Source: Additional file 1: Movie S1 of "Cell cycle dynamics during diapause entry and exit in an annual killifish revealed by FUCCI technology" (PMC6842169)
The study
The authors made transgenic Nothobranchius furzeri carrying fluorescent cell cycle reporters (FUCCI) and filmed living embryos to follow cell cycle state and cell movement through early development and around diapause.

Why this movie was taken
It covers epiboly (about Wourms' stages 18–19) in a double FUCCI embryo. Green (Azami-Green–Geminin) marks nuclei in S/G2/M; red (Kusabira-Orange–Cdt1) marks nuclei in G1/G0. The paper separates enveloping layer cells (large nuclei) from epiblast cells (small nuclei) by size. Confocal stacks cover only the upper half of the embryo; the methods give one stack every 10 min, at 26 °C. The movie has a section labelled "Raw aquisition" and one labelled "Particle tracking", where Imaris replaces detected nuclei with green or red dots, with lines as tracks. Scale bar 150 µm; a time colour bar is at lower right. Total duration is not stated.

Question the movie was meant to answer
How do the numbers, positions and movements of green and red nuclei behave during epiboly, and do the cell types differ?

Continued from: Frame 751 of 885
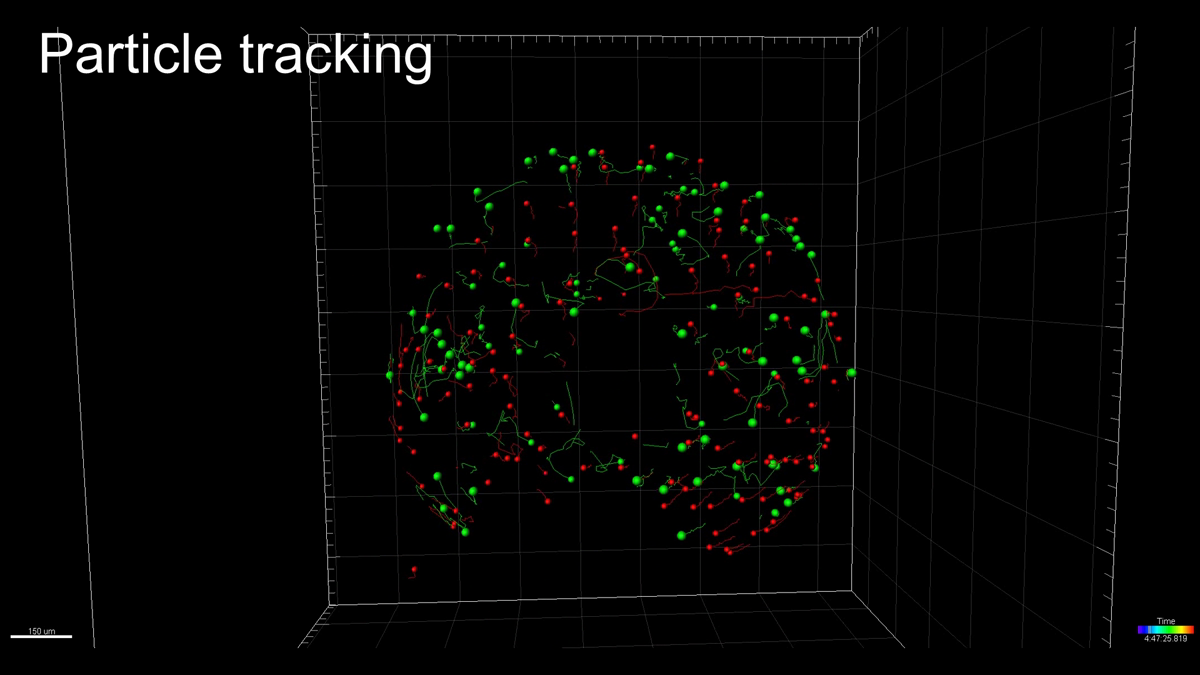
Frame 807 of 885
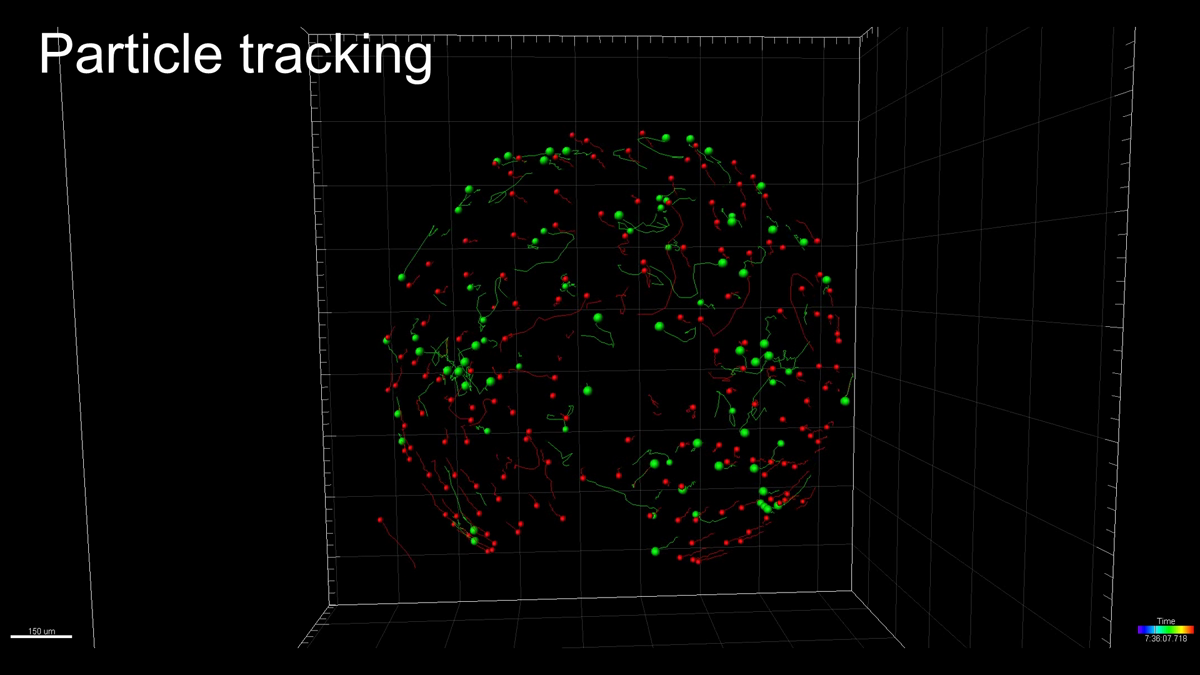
Closure over the yolk continues for another 2 h 49 min, while EVL near the crest moves as neighbours sharing a path. The gap between Geminin-positive leaders on the two lower flanks narrows by about a sixth, and Cdt1-positive nuclei, probably epiblast, advance alongside on parallel tracks, closing their own gap by about a quarter. One side's Geminin-positive leader advances about three times farther than the other. Although that motion has the rotational sense of the outside speck, Cdt1-positive nuclei as a whole turn slightly the opposite way, so rotation does not explain the difference and the convergence is real.

Two large, EVL-like nuclei near the crest drift in roughly the same direction for about 90 min, then both turn back, keeping Geminin. Shared timing suggests a connected sheet under changing tension rather than individual crawling, although yolk or embryo movement could carry both.

Cdt1-positive interior cells instead make long, divergent loops and rise from about 125 to 158 detected nuclei. Geminin-positive nuclei thin from about 89 to 71, partly along one upper flank, extending the G1/G0 shift, still without resolved divisions. The flank group tightens, then loosens with tangled tracks, consistent with transient crowding.

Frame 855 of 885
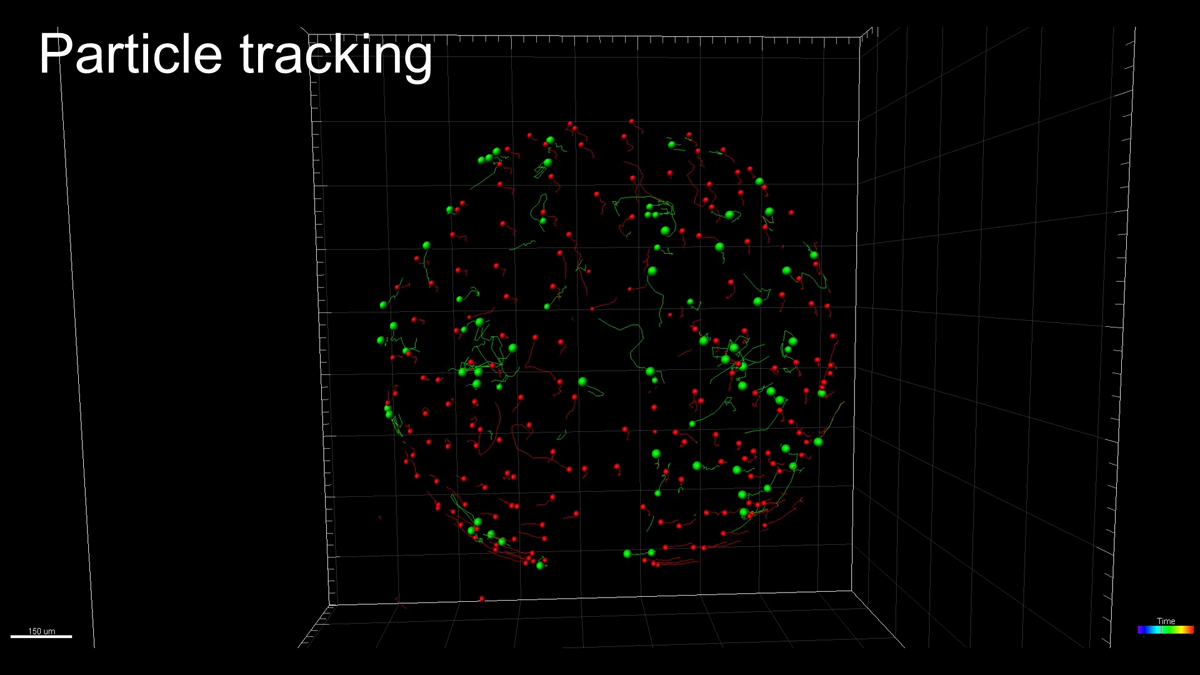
Closure over the yolk speeds up: in roughly 2 h 25 min (inferred from frame spacing, as the clock is now blank), the gap between leading Cdt1-positive nuclei, probably epiblast, roughly halves. Both sides advance about 100–120 µm on parallel tracks, so rotation cannot explain it; a shrinking margin nearing the vegetal pole would fit. Geminin-positive leaders also converge, but on one side a newly detected nucleus takes the lead partway through, by entering S phase or moving into view, so Cdt1 is the better gauge.

Near the crest, the two EVL-like nuclei now separate, one travelling roughly 180 µm marginward and the other about 130 µm the opposite way, while a third barely moves. That weakens my shared-tension reading; local rearrangement or motion in different layers is as likely.

Cdt1-positive nuclei now occupy more of the lower interior, fairly evenly spaced, consistent with dispersing G1/G0 epiblast or improved detection. Both Geminin-rich groups persist, still exchanging neighbours.

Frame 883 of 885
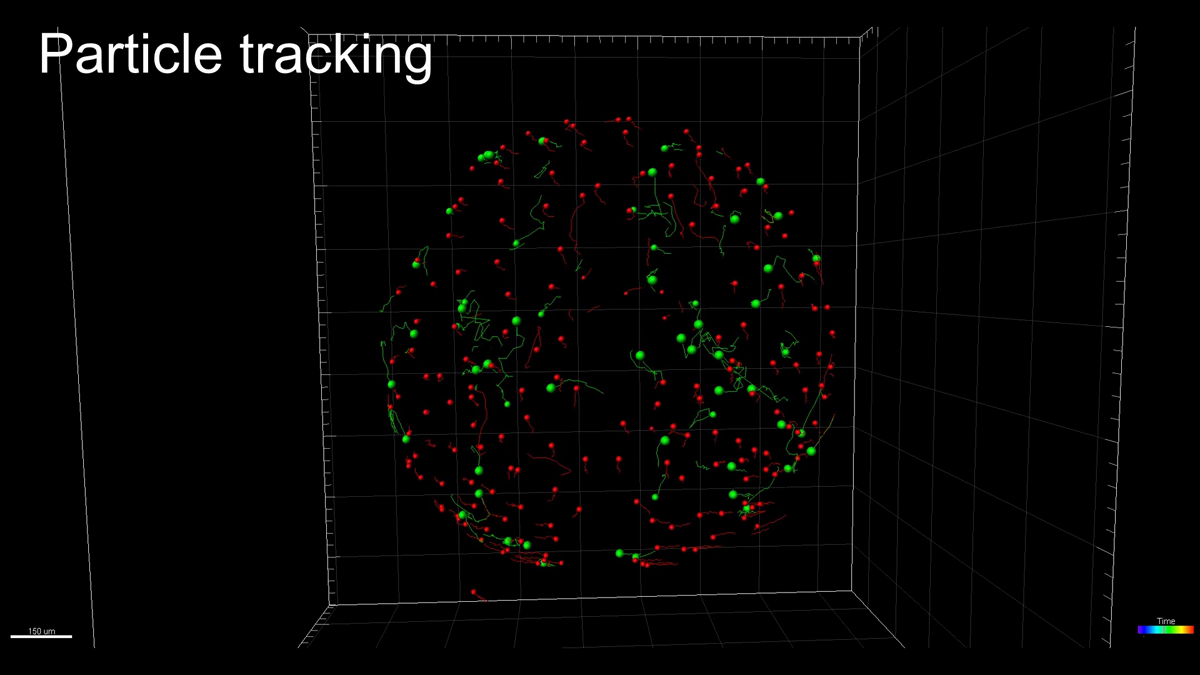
The blastoderm is still closing at the end of the run, but more slowly. Over roughly 85 min (inferred), the gap between leading Cdt1-positive nuclei, probably epiblast, narrows by about a quarter, to roughly 180 µm. The outside speck shifts with only one side's advance, so rotation cannot explain both, and full closure over the yolk is not shown.

EVL-like nuclei still move on separate paths. One above the crest travels about 150 µm away from the closing margin, another glides sideways by about 80 µm, and the earlier marginward traveller turns partly back, all retaining Geminin. This favours local rearrangement over one uniform pull.

One Geminin-rich flank group stretches into an oblique string; the other thins. A Geminin-positive nucleus also appears among Cdt1-positive cells on a lower flank and persists while moving marginward, consistent with S-phase entry or movement into view. Geminin-positive nuclei end at about 56, from 105 at the start, against about 170 Cdt1-positive. Some late losses may be missed detections, but the decline was gradual, and one loss near the crest is a swollen nucleus whose raw signal truly vanished. The shift toward G1/G0 is therefore well supported, though no division is resolved.

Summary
The embryo spreads a blastoderm over its yolk. The file plays one run of roughly 11.4 h three times (raw signal, raw with tracks, tracks alone). At 0 h, Geminin-positive (S/G2/M) and Cdt1-positive (G1/G0) nuclei intermingle in a cap that stops short of the lower margin. Large Geminin-positive nuclei, probably EVL, streamed marginward along one flank during the first 2 h, then slowed and partly reversed by about 5 h. From about 7.5 to 10 h, Cdt1-positive nuclei, probably epiblast, advanced from both sides on parallel tracks and roughly halved the remaining gap. Closure then slowed and was incomplete at the end. Opposing motion excludes rotation, and the nuclei did not follow the turning of specks outside the embryo. In another annual killifish, an expanding EVL pulls the adhering deep cells with it while they also wander by themselves [PMC5465322]; that would fit, but no force was visible here. Meanwhile large Geminin-positive nuclei swelled abruptly, one by one, into round, diffuse signals about 40 µm across, and several lost Geminin 1–4 h later without visible daughters. This resembles a slow or failed EVL mitosis.

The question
Largely yes for numbers and movement. Detected Geminin-positive nuclei fell steadily from about 105 (frame 625) to 56 (frame 883), and Cdt1-positive nuclei rose from about 75 to 170; raw signal shows the same trend. The Cdt1 gain is about twice the Geminin loss, as one round of epiblast division would give, but no new Cdt1-positive nuclei could be linked to lost Geminin-positive ones, and early undercounting (frame 597) and growth of the covered area contribute. Cdt1-positive nuclei end up dispersed and line the closing margin; Geminin-positive nuclei concentrate in flank groups and scattered large cells. Both states migrate. In the central region, Geminin-positive nuclei moved about 20 µm in an hour, on more winding paths, against about 14 µm for Cdt1-positive ones, though linking errors could inflate this. Large, EVL-like nuclei are mainly Geminin-positive, whereas small nuclei occur in both states. Layer identity rests on size alone.

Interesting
1. Several large nuclei swelled within one 10 min step. One glided near the crest, swelled at about 7 h and lost Geminin at about 11.3 h; another broke into several Geminin-positive bodies. EVL cells may enter mitosis but fail to divide, as reported in another annual killifish [PMC5465322], or they may be extruded. The swelling is clear; the cause is uncertain. Histone and membrane markers at 1–2 min intervals, with DNA content measurements, would decide.

2. Geminin-rich groups on both flanks persisted for hours while exchanging neighbours. They could be proliferative zones, crowded cells, or several nuclei sharing fused or undivided EVL cells. Persistence is fairly clear, but meaning is uncertain. An EVL membrane marker with phospho-histone H3 staining would separate these.

3. Cdt1-positive nuclei in the lower interior became more numerous and more evenly spaced than chance placement. Contact repulsion could do this, yet deep cells in the other killifish gather along EVL borders [PMC5465322], which could also impose spacing. Confidence is low, because few nuclei were measured. Mosaic membrane labelling could show whether cells turn away after contact or follow EVL borders.

